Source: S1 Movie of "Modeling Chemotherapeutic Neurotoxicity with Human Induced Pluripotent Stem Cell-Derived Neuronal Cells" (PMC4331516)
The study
The authors test whether human neurons made from induced pluripotent stem cells (commercial iCell Neurons, cortical type) can be used to study the nerve damage caused by chemotherapy, mainly by measuring neurites, viability and apoptosis after drug treatment.

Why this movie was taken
It follows live cells under each drug, alongside fixed-time-point imaging of neurites. Five fields are shown together in greyscale transmitted light, with no fluorescent marker. Top row, left to right: 10 µM paclitaxel, 10 µM vincristine, 10 µM cisplatin (three drugs that cause neuropathy in patients). Bottom row: 0.17% DMSO (vehicle control), 10 µM hydroxyurea (chemotherapy drug not known to cause neuropathy, negative control), and a clock (Hr:Min). Cells were plated on laminin and grown for 4 h before drug or vehicle was added; imaging began 1 h before addition, when the panels are labelled "media only". 40x objective, one image every 10 min for 28 h. Each panel has a scale bar, apparently 10 µm (the label is small).

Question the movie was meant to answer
How do the neurons and their neurites behave over time under each drug, compared with the controls?

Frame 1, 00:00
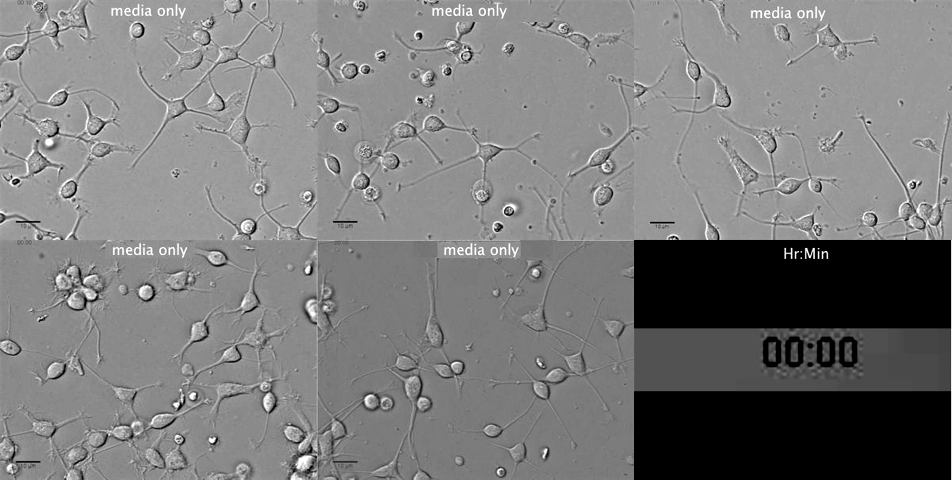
These are human cortical-type neurons made from stem cells, non-dividing and rebuilding their processes after plating. Each cell grips laminin, probably through integrins, and pushes out neurites. In neurons generally, parallel microtubules stiffen the neurite shaft and carry motor-driven cargo from the soma, while actin in the growth cone probes the surface and pulls the tip forward. The drugs strike different parts of this system: paclitaxel over-stabilises microtubules, vincristine makes them disassemble, and cisplatin crosslinks DNA. Hydroxyurea starves DNA replication of nucleotides, so it should largely spare cells that no longer replicate; DMSO controls for the solvent.

No drug is present yet, and all five fields are in early outgrowth, only hours after plating. Many neurons already carry one to several thin, fairly straight neurites, often several cell bodies long, which implies working microtubule arrays. Some end in splayed, spiky tips, as on the broad cell in the future cisplatin field, consistent with filopodia-bearing growth cones. Other cells are still round, either slow to attach or failing. Small, dark, granular bodies, common in the future vincristine field, are probably cells that died during thawing or plating, so some death precedes treatment. Density and clumping also differ, so each field is best compared with its own start.

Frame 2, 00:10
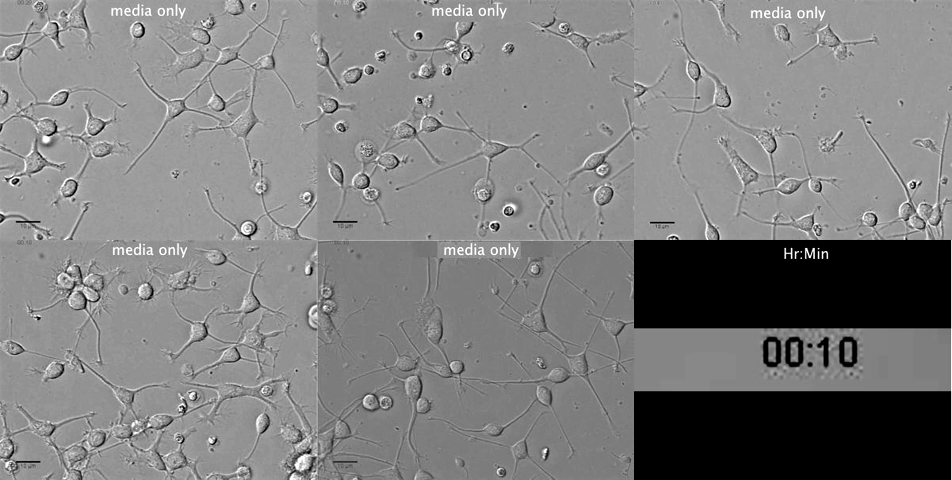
The neurons are still in drug-free outgrowth, and their cell bodies and processes are mobile even without treatment. In the future vincristine field, the central branched neuron shifts its soma slightly toward its forked neurite while nearby dead bodies stay put, so the cell moved, not the stage. An oval soma in the future DMSO field moves further, by roughly its own length. Neurites pulling on their adhesions, with actomyosin contraction in the soma, probably drive such shifts. This is the baseline against which drug effects must be judged.

More fine neurites are visible in the future DMSO and hydroxyurea fields, but focus seems to have changed there, so this cannot be counted as growth. The future cisplatin field looks the same down to its filopodia. Because filopodia usually turn over within minutes, this is more likely a repeated image than motionless growth cones. No neurite loss or new death is evident.

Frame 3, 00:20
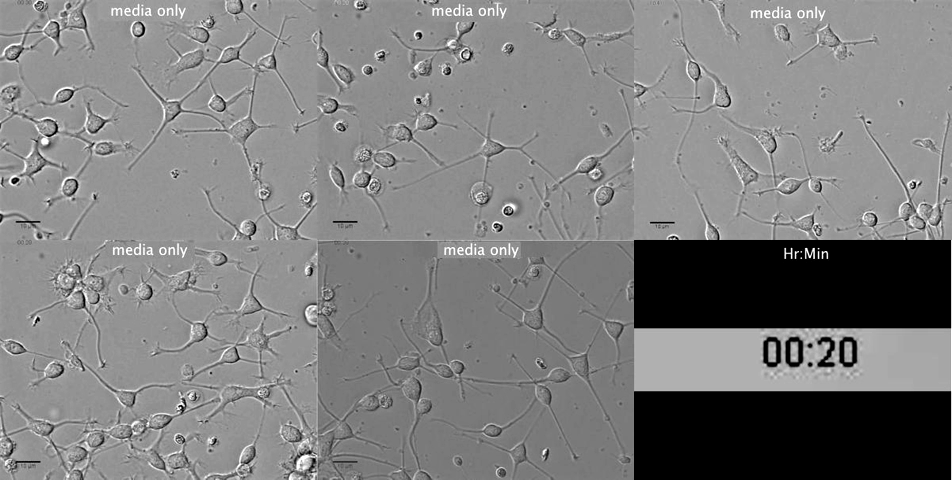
The neurons keep remodelling before any drug arrives, and the clearest behaviour is movement of whole cell bodies. In the future DMSO field, the oval neuron near the lower edge has moved again by at least its own length, and now trails a process back toward its old position. Such a jump within 10 minutes suggests that the soma is sliding along its process, probably pulled by actomyosin and by microtubule motors acting on the nucleus.

In the future vincristine field, the central neuron keeps its long neurite, its fork and its thin process toward the neighbouring pair, and pushes up a new process roughly 11 µm long. The pair's own neurite, which ended against that thin process at 00:10, has drawn back by about 8 µm, so contacts are still provisional. A neuron in the future paclitaxel field shows a longer sideways neurite, consistent with extension. The clustered DMSO cells look spikier, but focus could explain that.

The future cisplatin field is again unchanged, supporting a repeated image, so its baseline motility cannot be judged.

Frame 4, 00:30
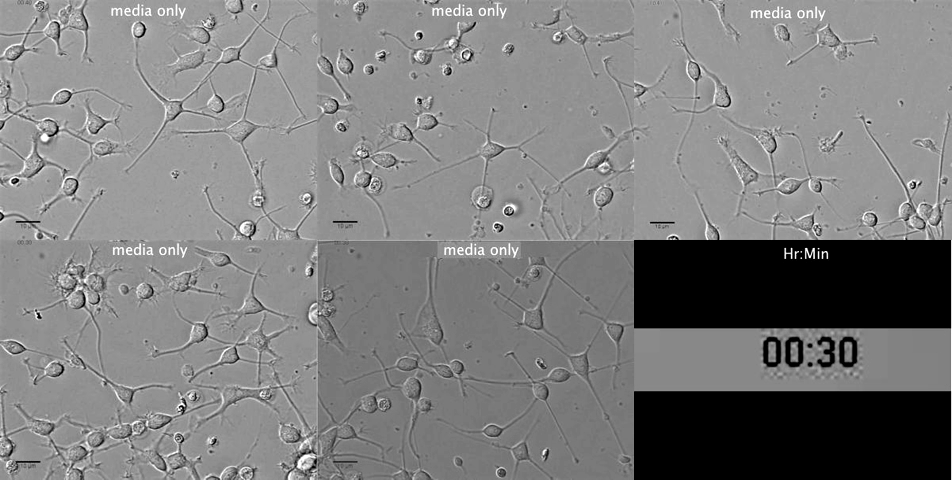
The neurons are still drug-free, and they keep extending processes and making contacts while their somata shift. In the future paclitaxel field, the central branched neuron's upper neurite, which ended in a splayed tip short of a round cell, now appears continuous with that cell. The round cell already had a faint, thin process pointing at that tip at 00:20, so the gap of roughly 12 µm was probably closed from both sides, not by one fast growth cone. The frames cannot show whether this is more than touch, and synapses are unlikely so soon after plating.

In the future vincristine field, one arm of the central neuron's fork looks longer, and a neuron to its right has slid a short way along its neurite axis, fitting the traction-driven movement suggested earlier. DMSO and hydroxyurea neurons keep their main neurites. The future cisplatin field again matches down to its filopodia, so it still provides no baseline motility.

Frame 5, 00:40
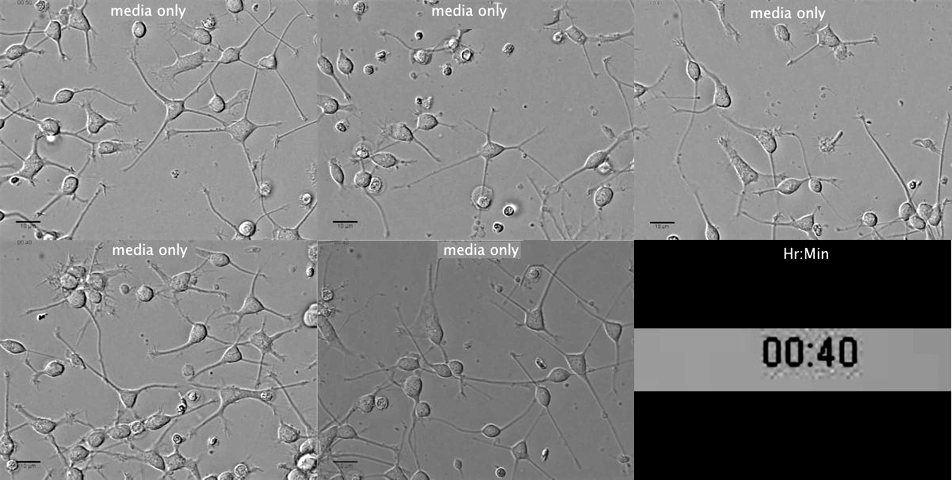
The drug-free neurons keep testing contacts and reshaping them. In the future paclitaxel field, the central branched neuron's upper neurite again shows a splayed tip a few micrometres short of the round cell, but the round cell's own thin process still runs down to meet the shaft just behind that tip. The contact therefore apparently holds, while the growth cone opens out again beside it, a few micrometres further forward than at 00:20. Actin probably lets the tip keep exploring past a first weak adhesion, while the neurite's microtubules keep the rest of it extended.

In the future hydroxyurea field, somata shift by a few micrometres while keeping their main neurites, and the broad neuron at the left edge draws out its process toward the field. DMSO neurons move little. The future vincristine field now also repeats its previous image, and cisplatin still does, so neither should be read as truly still. No clear new death is visible.

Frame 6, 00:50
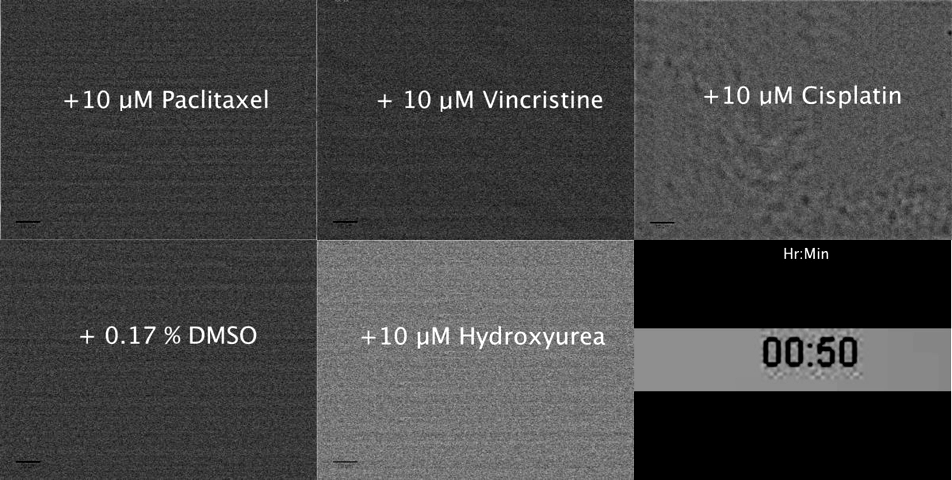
The neurons are due to meet their treatments about now, but none can be seen at this moment: the labels announce each addition over blank, noisy fields, so the missing cells are an imaging gap and not death or detachment. The 00:40 images remain the last view before treatment.

From other work, the drugs should act on different clocks. Paclitaxel and vincristine are lipophilic and can reach tubulin within minutes to hours. At 10 µM, a high dose, neurites and growth cones would probably show effects first. Cisplatin must enter, swap its chloride ligands for water and bind DNA, so damage signalling and any apoptosis would probably take many hours. Hydroxyurea's main target, ribonucleotide reductase, matters little for neurons that do not replicate DNA.

Adding liquid can also shear weak contacts, lift loosely held cells and shift the field. Changes shared with DMSO when the cells reappear would therefore suggest handling or solvent effects, not drug action.

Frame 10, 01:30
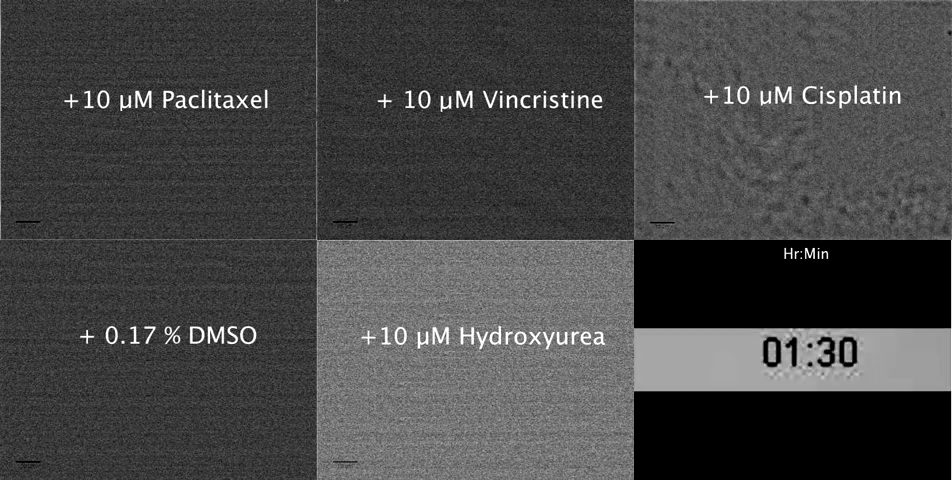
The neurons remain out of sight, so nothing about their response can be read from this interval. All five fields hold the same blank image from 00:50 to 01:30, and even the mottled texture in the cisplatin field stays fixed, so it is not evidence of living or dying cells. Imaging began about 1 h before addition, so the drugs could have gone in at any point in this gap.

The gap matters most for the two tubulin drugs. In other cells, micromolar vincristine can begin dismantling microtubules within tens of minutes, and paclitaxel can suppress their dynamics about as fast, so growth cones may already have stalled or begun retracting unseen. Cisplatin is less likely to have changed cell shape yet. The first returning image will therefore probably show neurons already exposed for some unknown time, to be compared with 00:40 and with DMSO.

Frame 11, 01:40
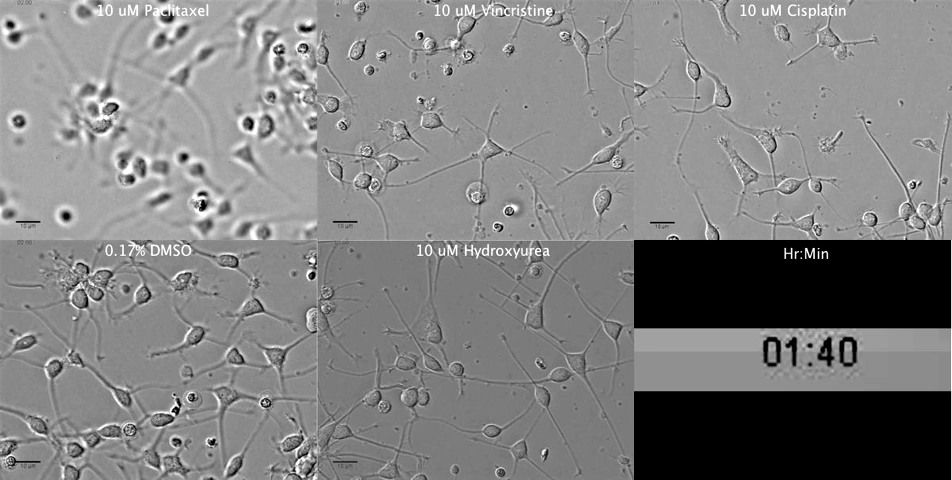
The neurons are back in view under treatment, and where a field can be compared with its own start, no wholesale neurite loss has occurred. In vincristine, the central branched neuron still holds several long processes. Probably too little microtubule polymer has been lost to collapse the shafts: exposure may be short, and in other neurons older, MAP-bound microtubules resist disassembly longer than the dynamic ones near growth cones. The faint time stamps inside the hydroxyurea and, less legibly, vincristine fields read about 01:00, so these cells may have had less exposure than the shared clock suggests. A few vincristine cells have short, spiky or ragged margins, but the clustered DMSO cells do too, so this cannot be assigned to the drug.

The cisplatin field is still the media-only image, identical down to its filopodia, so it says nothing yet about the drug. DMSO and hydroxyurea neurons carry long, fairly straight neurites, so handling and solvent did not broadly strip cells away. Paclitaxel neurons retain blurred neurites, but the field is out of focus and its cell layout does not match 00:40. These are probably different cells, so tip retraction and early loss cannot be judged.

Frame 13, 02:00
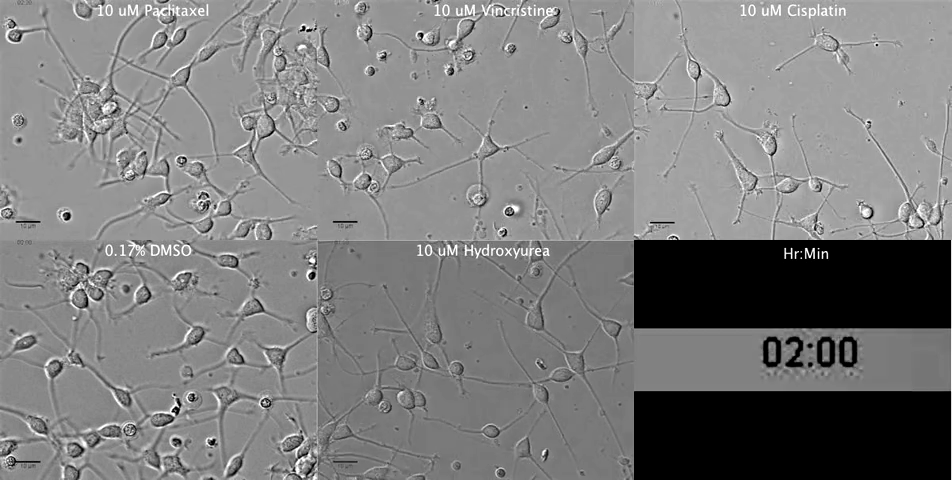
The neurons are actively remodelling in cisplatin, now shown after dosing. Compared with the media-only view, a long process that bridged two cells has parted, leaving a free splayed tip, and a small neuron's curved neurite has let go of its neighbour's spiky margin and straightened, as it would if tension had overcome weak adhesion. Three small, poorly attached cells have gone, presumably washed away. Meanwhile the triangular neuron below sends up a new process, and another neurite rises toward the oval cell, so growth continues alongside release. One round cell has shifted and become more refractile, perhaps loosening its grip.

Almost all of this separates the pre-drug image from 01:50, probably an hour or more, with less change by 02:00. Handling and ordinary growth could therefore explain it as well as drug.

Paclitaxel neurons, now in focus, keep many long, straight neurites, so these have not collapsed. Vincristine shafts also persist while a few ragged cells change outline. Hydroxyurea somata and processes shift modestly. DMSO shows one unchanged image from 01:40 to 02:00, so it offers no motility control here.

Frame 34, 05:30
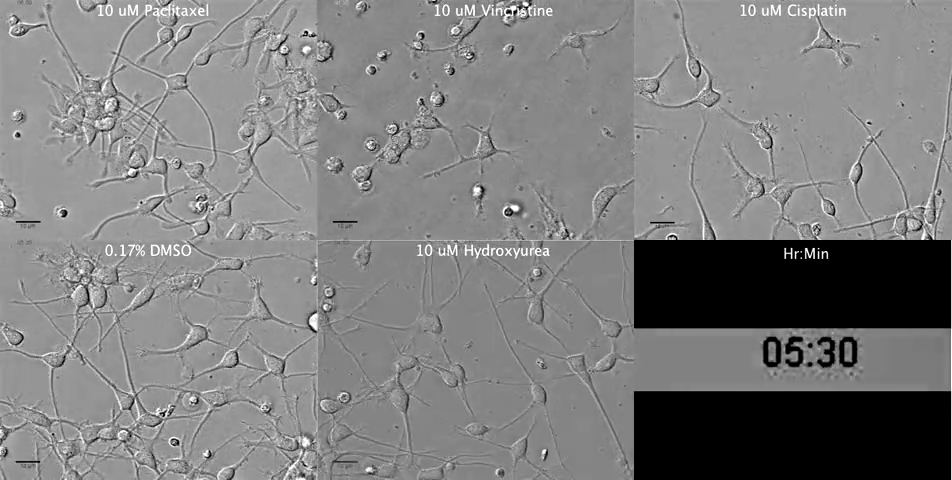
Vincristine neurons are now losing their neurites while many cell bodies stay attached, so the processes fail before the cells clearly die. The loss is abrupt: long shafts go from several neurons between 02:30 and 02:40, and the visible length of processes and cell edges falls by about a fifth. The central neuron gives way more slowly. Its fork and upper arms shorten, but its left-hand shaft is still roughly 34 µm long at 04:30 and 24 µm at 05:30. Its left-hand neighbours gather into a rounded clump by about 03:10. Lost microtubules would remove the shaft's support; in gastric cancer cells vincristine also activates RhoA and actomyosin contraction through GEF-H1 (PMC3522013). DMSO neurons keep and add processes, so handling and solvent do not explain this.

Paclitaxel neurons keep their long neurites but rearrange little, as expected if stabilised microtubules preserve shafts without supporting advance, although some rounded cells beside the clump flatten and spread.

Hydroxyurea neurons stay motile: an oval soma glides about 20 µm past its multipolar neighbour. Cisplatin neurons remain mixed: the upper one shortens its long arms, while a neurite from the lower edge climbs roughly 30 µm by 04:40 to meet the upper pair. The refractile round cell I thought was loosening has apparently sprouted a neurite and moved, so it was viable.

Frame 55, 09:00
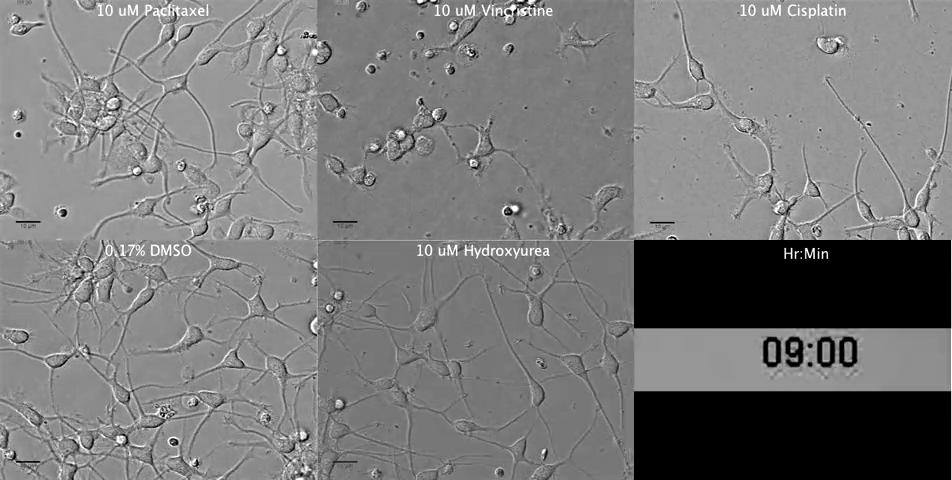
Cisplatin neurons now diverge, with individual cells failing beside neighbours that still grow. The upper neuron has lost its right arm by about 06:10, drops its remaining arms between 08:00 and 08:20, when it looks ragged, and is a refractile, neurite-free body by 09:00. The neuron joined below the spiky cells loses its long rightward process over a similar period and contracts into a rounded, refractile cell. Apoptosis after DNA damage could explain this, since caspases can drive actomyosin contraction, but without a marker, background death remains possible. Rounding alone is not proof: another neuron rounds at 08:20 and has spread again by 09:00. Nearby, a long straight neurite persists and advances roughly 15 µm, so outgrowth has not failed generally.

Vincristine's central neuron loses its long left shaft by 06:30 yet stays attached, while its right arm reaches out. A thread touches the ragged cell below at 06:10–06:40, lets go, and returns by 07:10 as a continuous link of roughly 25 µm that holds by 09:00. Such repeated reaching favours active, probably actin-driven protrusion over a passively stretched tether.

Paclitaxel neurons keep nearly the same layout, continuing their stall. DMSO and hydroxyurea neurons still shift somata and rearrange fine processes within intact networks.

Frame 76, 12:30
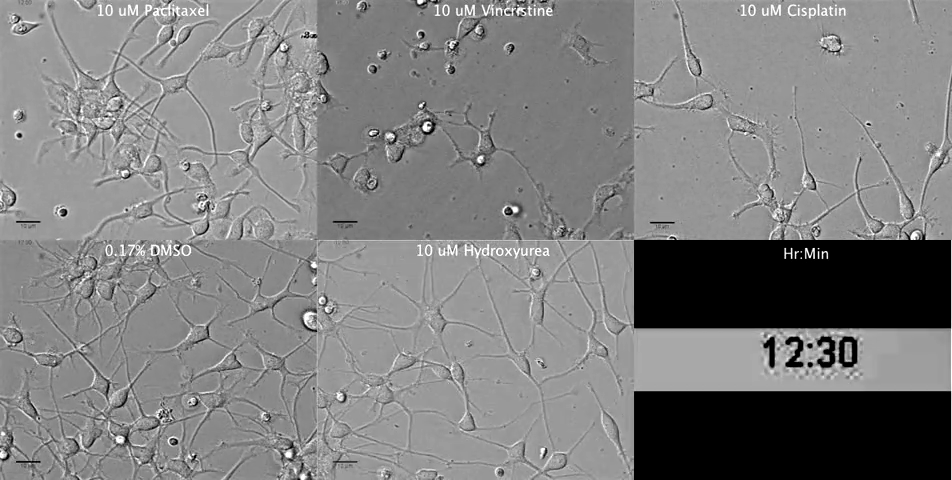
Hydroxyurea neurons keep both migrating and branching, as expected if blocking nucleotide synthesis matters little to cells no longer replicating DNA. The central neuron becomes multipolar; one process is short at 10:40 and reaches its neighbour's neurite by 11:20. That neighbour's soma slides about 15 µm up its leading neurite over the interval, half of it between 11:20 and 12:00. Near the right edge a soma moves much faster, shooting about 24 µm down its neurite between 12:00 and 12:30 and leaving a trailing process. Such jumps fit saltatory soma translocation, probably using microtubule motors and actomyosin. DMSO neurons also keep remodelling within an intact network.

Cisplatin neurons still diverge. A small neuron's upward neurite lengthens markedly between 12:00 and 12:30. The long straight neurite goes on advancing, briefly reaches the upper refractile cell at 10:50, then retracts by roughly 17 µm after 11:50. At the right edge, a soma moves up along its process. The upper refractile cell only becomes more ragged and never respreads, strengthening the case that it is dying.

Vincristine neurons rebuild no long, straight neurites; the central cell holds short, angular arms and its roughly 25 µm link, while the star-shaped cell fades to a ragged outline. Paclitaxel's main shafts barely change, though rounded, broad cell bodies appear along the lower edge.

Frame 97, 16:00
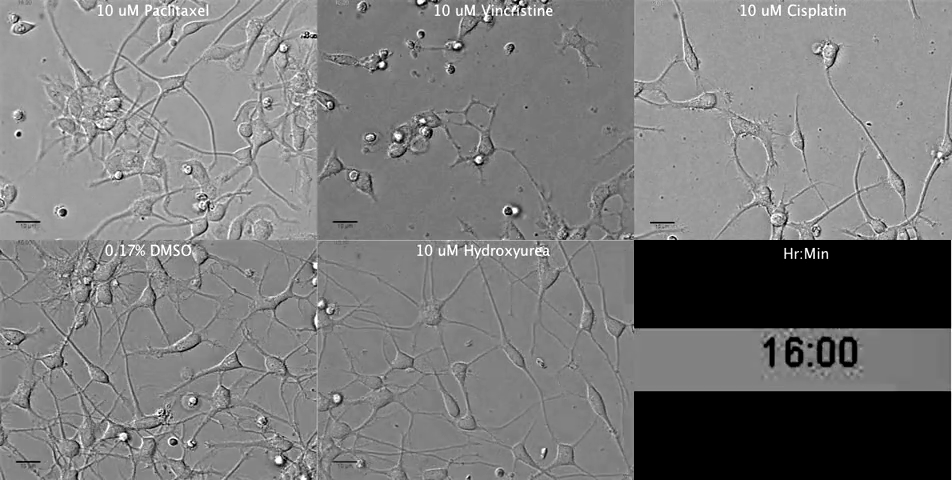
Cisplatin neurons still make and release contacts, and the upper cell is where they meet. The small neuron's neurite touches it at 13:10–13:20, lets go, touches again at 14:20–14:30 and has released by 14:50. The long neurite regrows, attaches at 13:50, slips off at 14:20 and is back by 14:30; that link lasts. The upper cell is drawn out toward whichever neurite holds it and rounds up when free, with a bleb-like bulge from about 13:50, so its change of shape may be passive and does not show that it is alive. The small neuron's soma meanwhile climbs roughly 20 µm up its neurite, leaving a trailing process.

Vincristine neurons regrow no long, straight shafts, but the central cell's short arms join in a loop by 14:30, and a thin process of 15–20 µm appears near the right edge. A rounded cell at the left edge elongates by 14:30 and crawls nearly 20 µm into the field. Actin protrusion and contraction probably survive microtubule loss; vincristine induces amoeboid-like motility in gastric cancer cells (PMC3522013). The star-shaped cell reappears with distinct arms, so its fading was partly focus.

Hydroxyurea somata glide along neurites and can reverse: the one near the right edge climbs back until 13:40, then returns partway by 16:00. DMSO neurons also migrate, while paclitaxel shafts stay nearly fixed.

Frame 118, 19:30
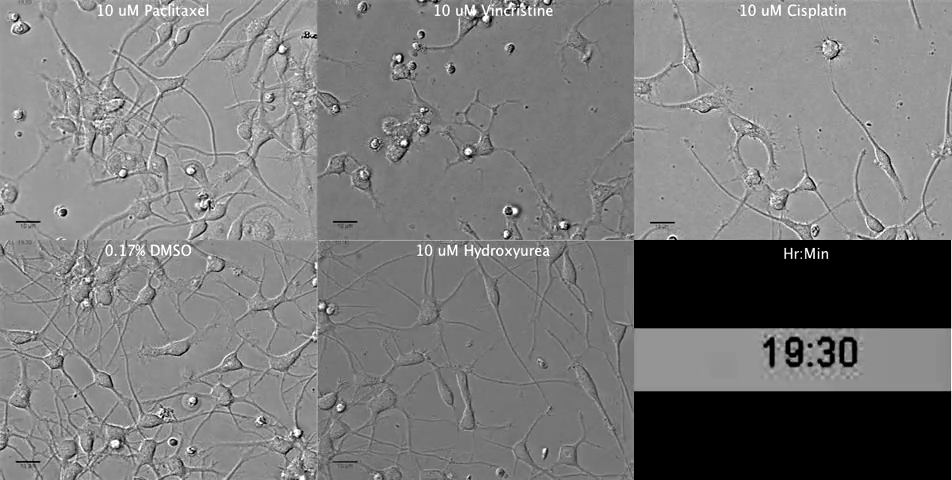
Cisplatin neurons can still build and reposition processes about a day after plating. Below the looped processes, a blunt-tipped neurite emerges clearly by 18:20 and advances steadily, roughly 28 µm in 70 minutes, so microtubule assembly and growth-cone traction still work there. The small neuron reverses: between 16:40 and 18:20 its soma slides back down its trailing process, then becomes triangular and links to a refractile neighbour. The long-neurite neuron climbs by about one soma length. Its link to the upper cell thins to a faint thread by 19:30, leaving that cell round with a knobbly margin and still of uncertain viability.

The elongated vincristine cell near the upper left pulls apart by 16:40: a smooth spindle withdraws to the field edge on a stretched thread, leaving a compact, granular body that is probably dying. Whether this was one cell or two is unclear. The central cell keeps its short arms and link.

One hydroxyurea soma travels roughly 25 µm along its upper neurite, mostly by 18:20. DMSO neurons keep their network. Paclitaxel shafts remain nearly fixed, but movement is not abolished: a fine process from the upper-left clump has crept out to a cell at the left edge by about 17:00, and by 19:30 a soma has slipped out of that clump and started up its neurite.

